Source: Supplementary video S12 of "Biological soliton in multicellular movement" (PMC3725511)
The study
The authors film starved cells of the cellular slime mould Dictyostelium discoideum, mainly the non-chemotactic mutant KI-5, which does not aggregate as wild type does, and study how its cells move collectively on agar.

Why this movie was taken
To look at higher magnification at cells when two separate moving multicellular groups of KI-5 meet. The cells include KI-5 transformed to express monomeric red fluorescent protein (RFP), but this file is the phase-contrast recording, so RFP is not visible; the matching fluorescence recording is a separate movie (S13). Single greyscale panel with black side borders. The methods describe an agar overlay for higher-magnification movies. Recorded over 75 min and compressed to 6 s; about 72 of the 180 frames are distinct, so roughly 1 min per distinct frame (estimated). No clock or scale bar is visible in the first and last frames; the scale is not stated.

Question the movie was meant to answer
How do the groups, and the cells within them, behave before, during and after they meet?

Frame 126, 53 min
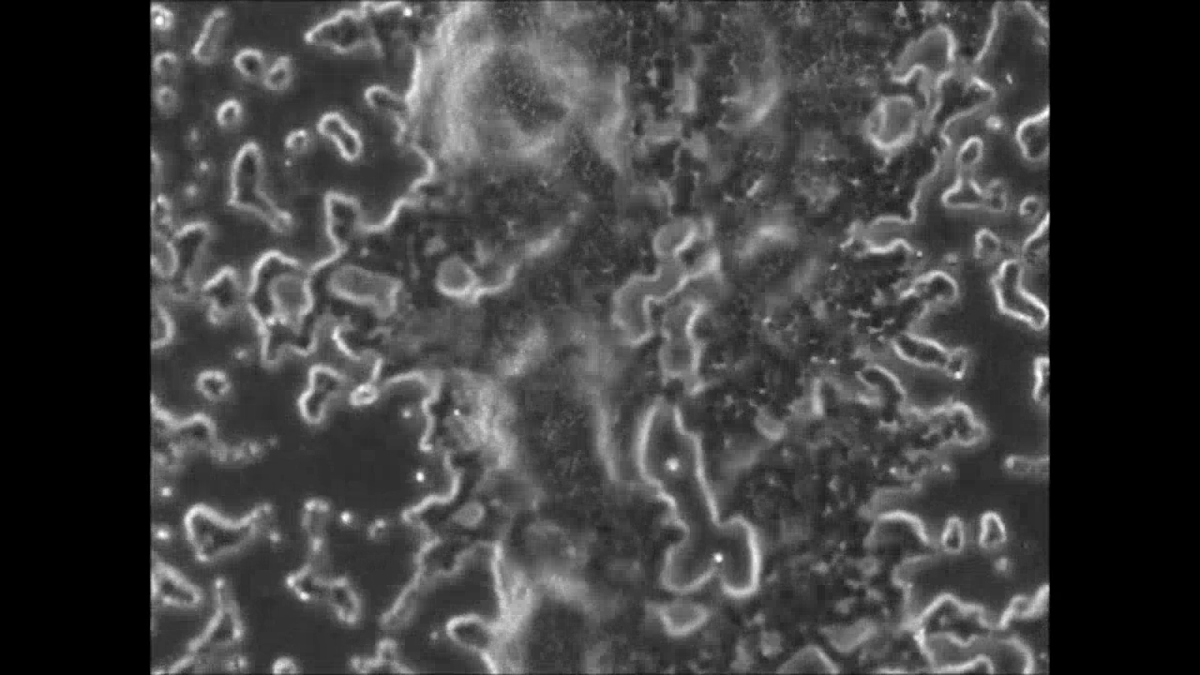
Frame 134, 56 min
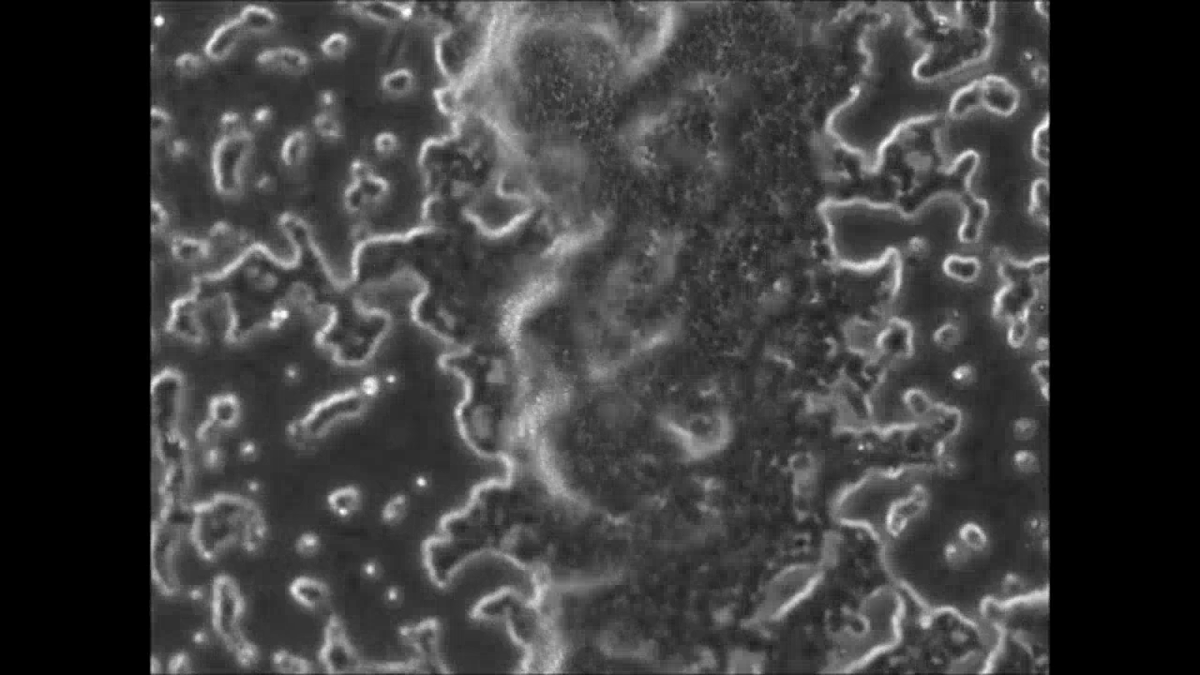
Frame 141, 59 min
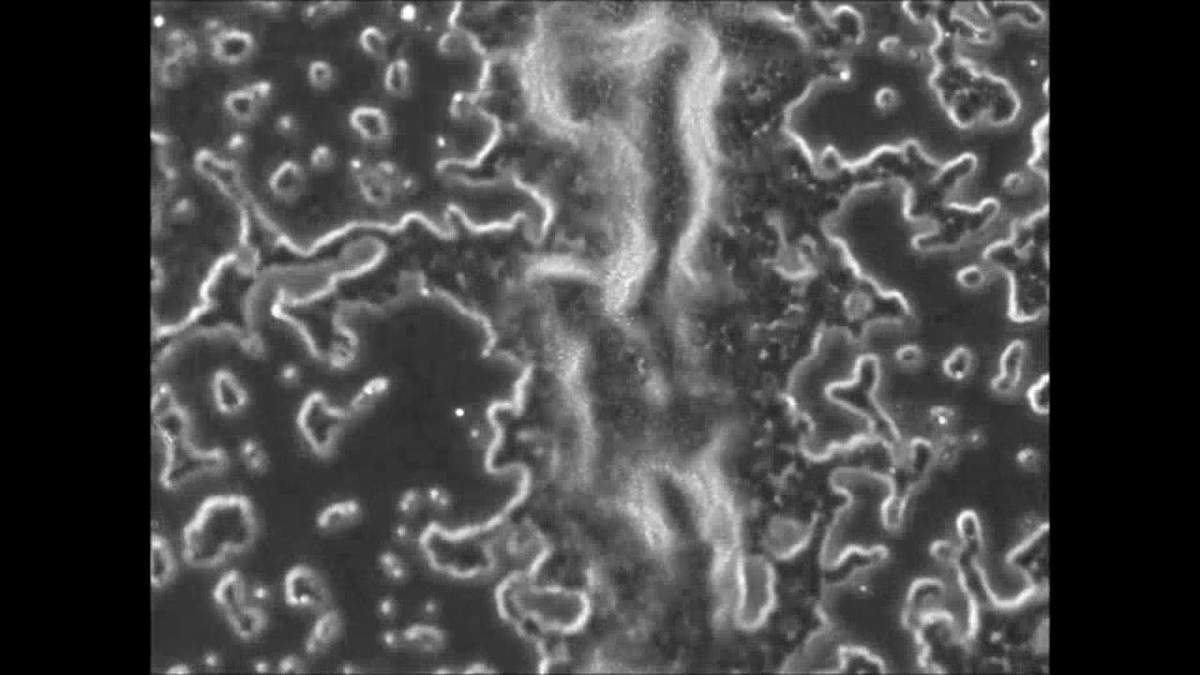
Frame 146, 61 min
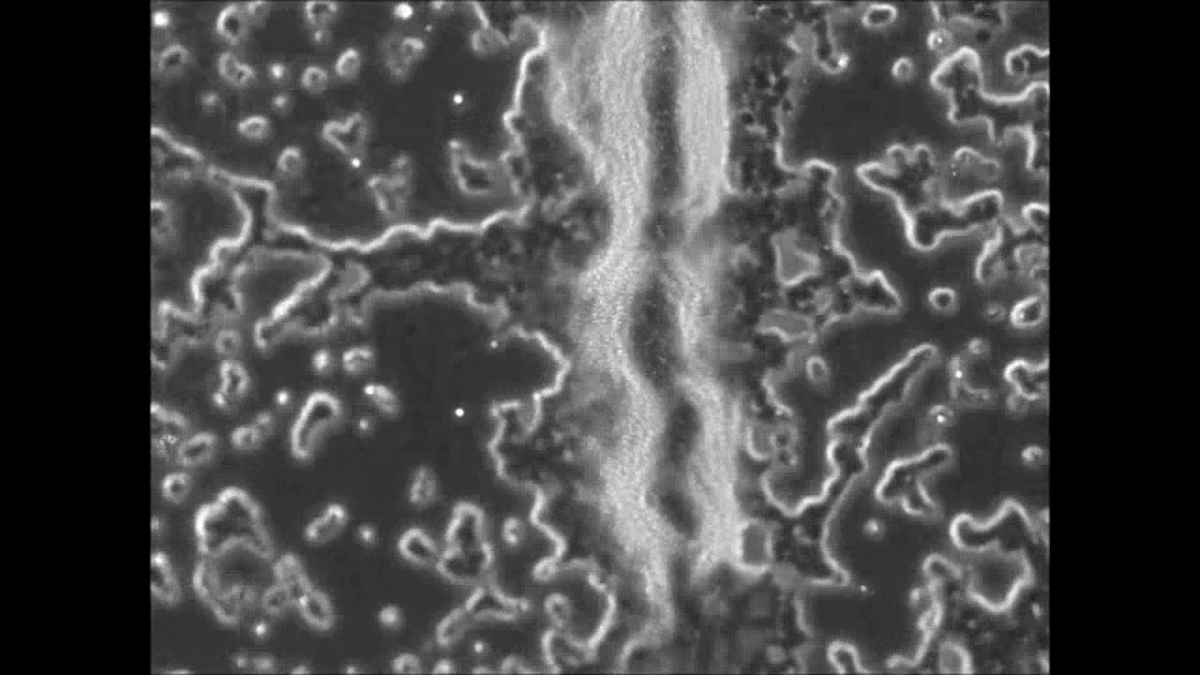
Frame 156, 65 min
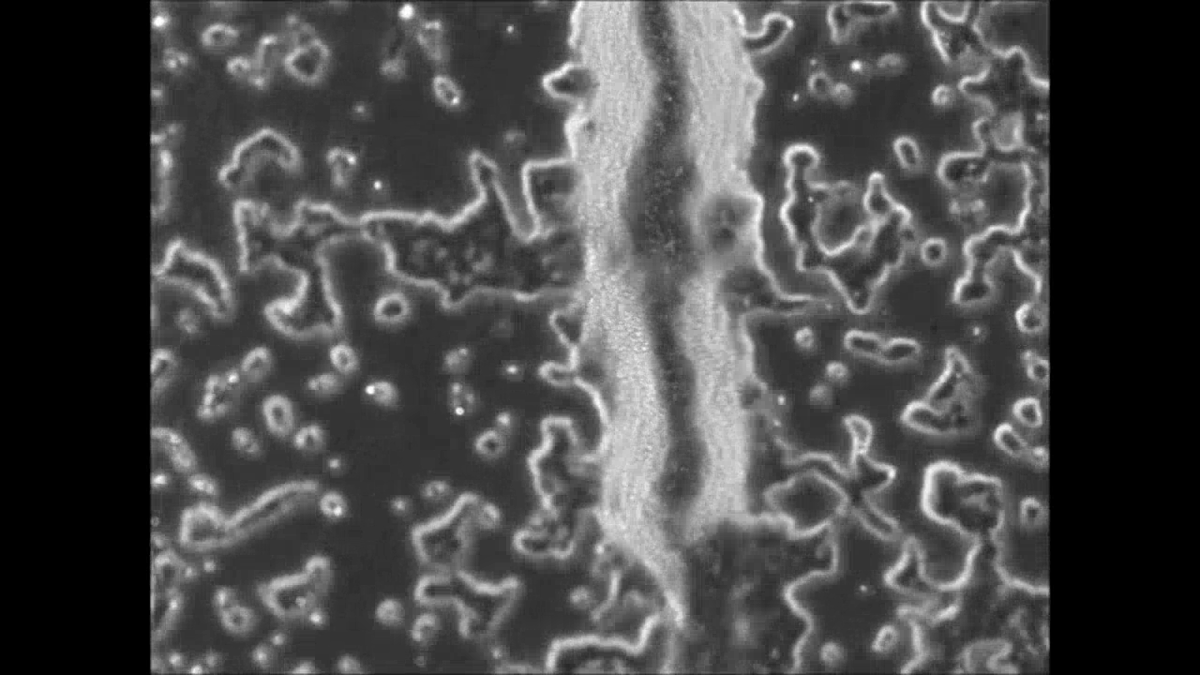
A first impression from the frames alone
The switch from narrowing to spreading comes about when uninterrupted crossing would predict. Seen: fronts have met along most of their length by about 53 min, the joined mass is narrowest at about 64-65 min, then both margins move out until 75 min. Rough contact-sheet estimates: each band was slightly over a quarter of the field wide before contact, and each margin moved about 1.5% of the field width per minute. Two such bands passing freely would overlap fully roughly 10 min after contact, close to the observed 11-12 min. The outgoing margins move about as fast as the incoming rears did and do not obviously slow. Inference: a passively relaxing pile should spread fast and then slow, so the timing favours crossing with little delay. The estimates are coarse, and active crawling out of a merged pile could also keep a steady speed.

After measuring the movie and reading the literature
Colliding cell bands leave more slowly than they came
When two moving bands of slime-mould cells collide, the switch from narrowing to spreading comes roughly when free crossing would predict, but this timing cannot prove free crossing, and in the one wide-field collision measured both outgoing bands fall behind schedule, mostly because they leave more slowly.

Two bands of non-chemotactic Dictyostelium cells meet, pile into one ridge, then spread apart. The first reader said the switch comes when unhindered crossing would predict, and took that as favouring crossing with little delay.

The description holds for this one collision. Both outer margins of the S12 mass move in at 11.5-13.8 px/min, turn at about 64-67 min and move out at about 10.5-11 px/min without clear slowing. Straight lines predict turns at 64.6 and 61.6 min; the fitted turns are 65.0 and 63.2. The RFP spread if anything speeds up, so a passively slumping pile is unlikely.

The inference is weaker. For equal bands, groups that bounce or swap cells without delay give the same outer margins as groups that pass, and the paper marks one cell that kept direction and one that reversed. I could not test unequal bands. Turn time is also blunt, because the closing rear dilutes any lag of the front. Against a synthetic free crossing, RFP exit is 5.9 min late with one plausible right-band speed and 0-2 min late with slower ones. This collision cannot say whether there is a short delay.

The independent wide-field collision, S4, is more telling. My first fits there used windows biased toward lateness, so I repeated them symmetrically. Before crossing, the bands sit on their extrapolated lines within 2 px. At 35-45 min after crossing, 20 of 20 strip profiles peak late, by about 20 px; at 70-90 min, 11 of 12 do, by about 45 px. A few strips were on time or caught background. Stretches that had not yet collided were on or slightly ahead of schedule up to 112 min. All strips belong to one collision, so this is one event, not twenty.

Because the lag keeps growing and extrapolates back to about the crossing itself, slower exit (about 1.0 against 1.65 px/min) explains it better than a long stop in the merged ridge. The cause is untested. Depleted ground is plausible: in S12, open substrate is 12% ahead of the bands and 36% behind the left one, and the paper shows that clearing cells ahead shrinks a band. Fading after 112 min could add to the late lag.

The paper plots narrowing and re-separation in Fig. 4 and states that waves pass through each other while cells leave independently of original direction. It gives no timing test; nor do the passages read in later KI-band papers. The result is modest: the timing fits crossing but does not prove it, and the one collision able to test exit speed shows the bands leaving late and slow.

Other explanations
1. Uninterrupted crossing without delay (reader). For: S12 margin turns fall 0.4-1.6 min after prediction; RFP agrees if the right band moves at 10.5 px/min; in S4 the lag extrapolates to near zero at the crossing itself (inference). Against: S4 outgoing lag, 20 of 20 strip profiles at 35-45 min. About 0.4 for S12 alone; about 0.1 for S4 over its whole exit.

2. Reflection or cell exchange without delay. For equal bands it gives the same outer margins (inference), so timing cannot separate it from crossing. Fig. 4 marks one cell that kept direction and one that reversed, and the text says some cells in each band did either. About 0.9 that both cell behaviours occur; I did not track cells.

3. Passive pile relaxing. It predicts fast, then slowing spread. S13 width grows 10 (2.8-17) px/min at 65-70 min and 17.5 (11-25) at 70-75; S12 margins do not clearly slow; S4 gives two distinct outgoing ridges. Against this: the S12 right margin's medians fall from 11.8 to 8.6, with overlapping intervals. About 0.05.

4. Active crawling out of a merged cluster. Fits the steady S12 exit and the paper's 'merge... glide... separate'. Not separable from rival 2 or the best explanation by margins. About 0.5.

5. A fixed dwell in the merged ridge. Fits early S4 lag of 18-21 px, but the lag keeps growing, so it cannot be all. About 0.25 as the main cause.

6. Ageing or fading of bands after 112 min in S4. The uncollided control ends at 112 min and the outgoing ridges fade, so late lag could include this. About 0.2.

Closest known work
Nearest: PMC3725511 (opened, source). Same collisions, merging and re-separation, cells keeping or reversing direction. Differs: no timing test; it states conserved properties, where S4 shows slower exit.

PMC7213982 (opened at passages, Hayakawa 2020). Same KI cells; colliding bands 'appear to pass through each other, retaining their shapes', with probable weak reorientation by collisions; bands outrun their cells and turn over. Differs: no post-collision delay or speed in the passages found.

PMC13710842 (opened at passages, Nat Commun 2026). KI bands, chirality and two-cell alignment; no band-collision delay in the passages found.

PMC3459850 (abstract only, Myxococcus rippling) and PMC7528125 (abstract only, phase shifts of colliding plasma solitons): analogies. Ohta & Yamanaka 2014 on soliton-like bands of self-propelled particles is cited in PMC7213982; the search did not return it and it was not opened.

Left as new: only the measured lag and slower exit in one S4 collision.

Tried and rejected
- First S12 margin trackers were captured by unrelated outlines; first S4 ridge trackers by background. Not used.
- S4 outgoing fits in checks had windows lopsided toward lag; replaced by the symmetric test of a check, which kept the direction but cut the early lag to 18-21 px and showed it growing.
- The two-Gaussian RFP model gave a large delay, but used an 18 px/min right-band speed that phase contrast does not support; demoted by a check.
- General slowing in S4 was tested on uncollided rows up to 112 min and not seen.
- S4 hold-out extrapolation over 35 min erred by 1 +/- 12 px (20 tracks), but the lag test extrapolates further than that.

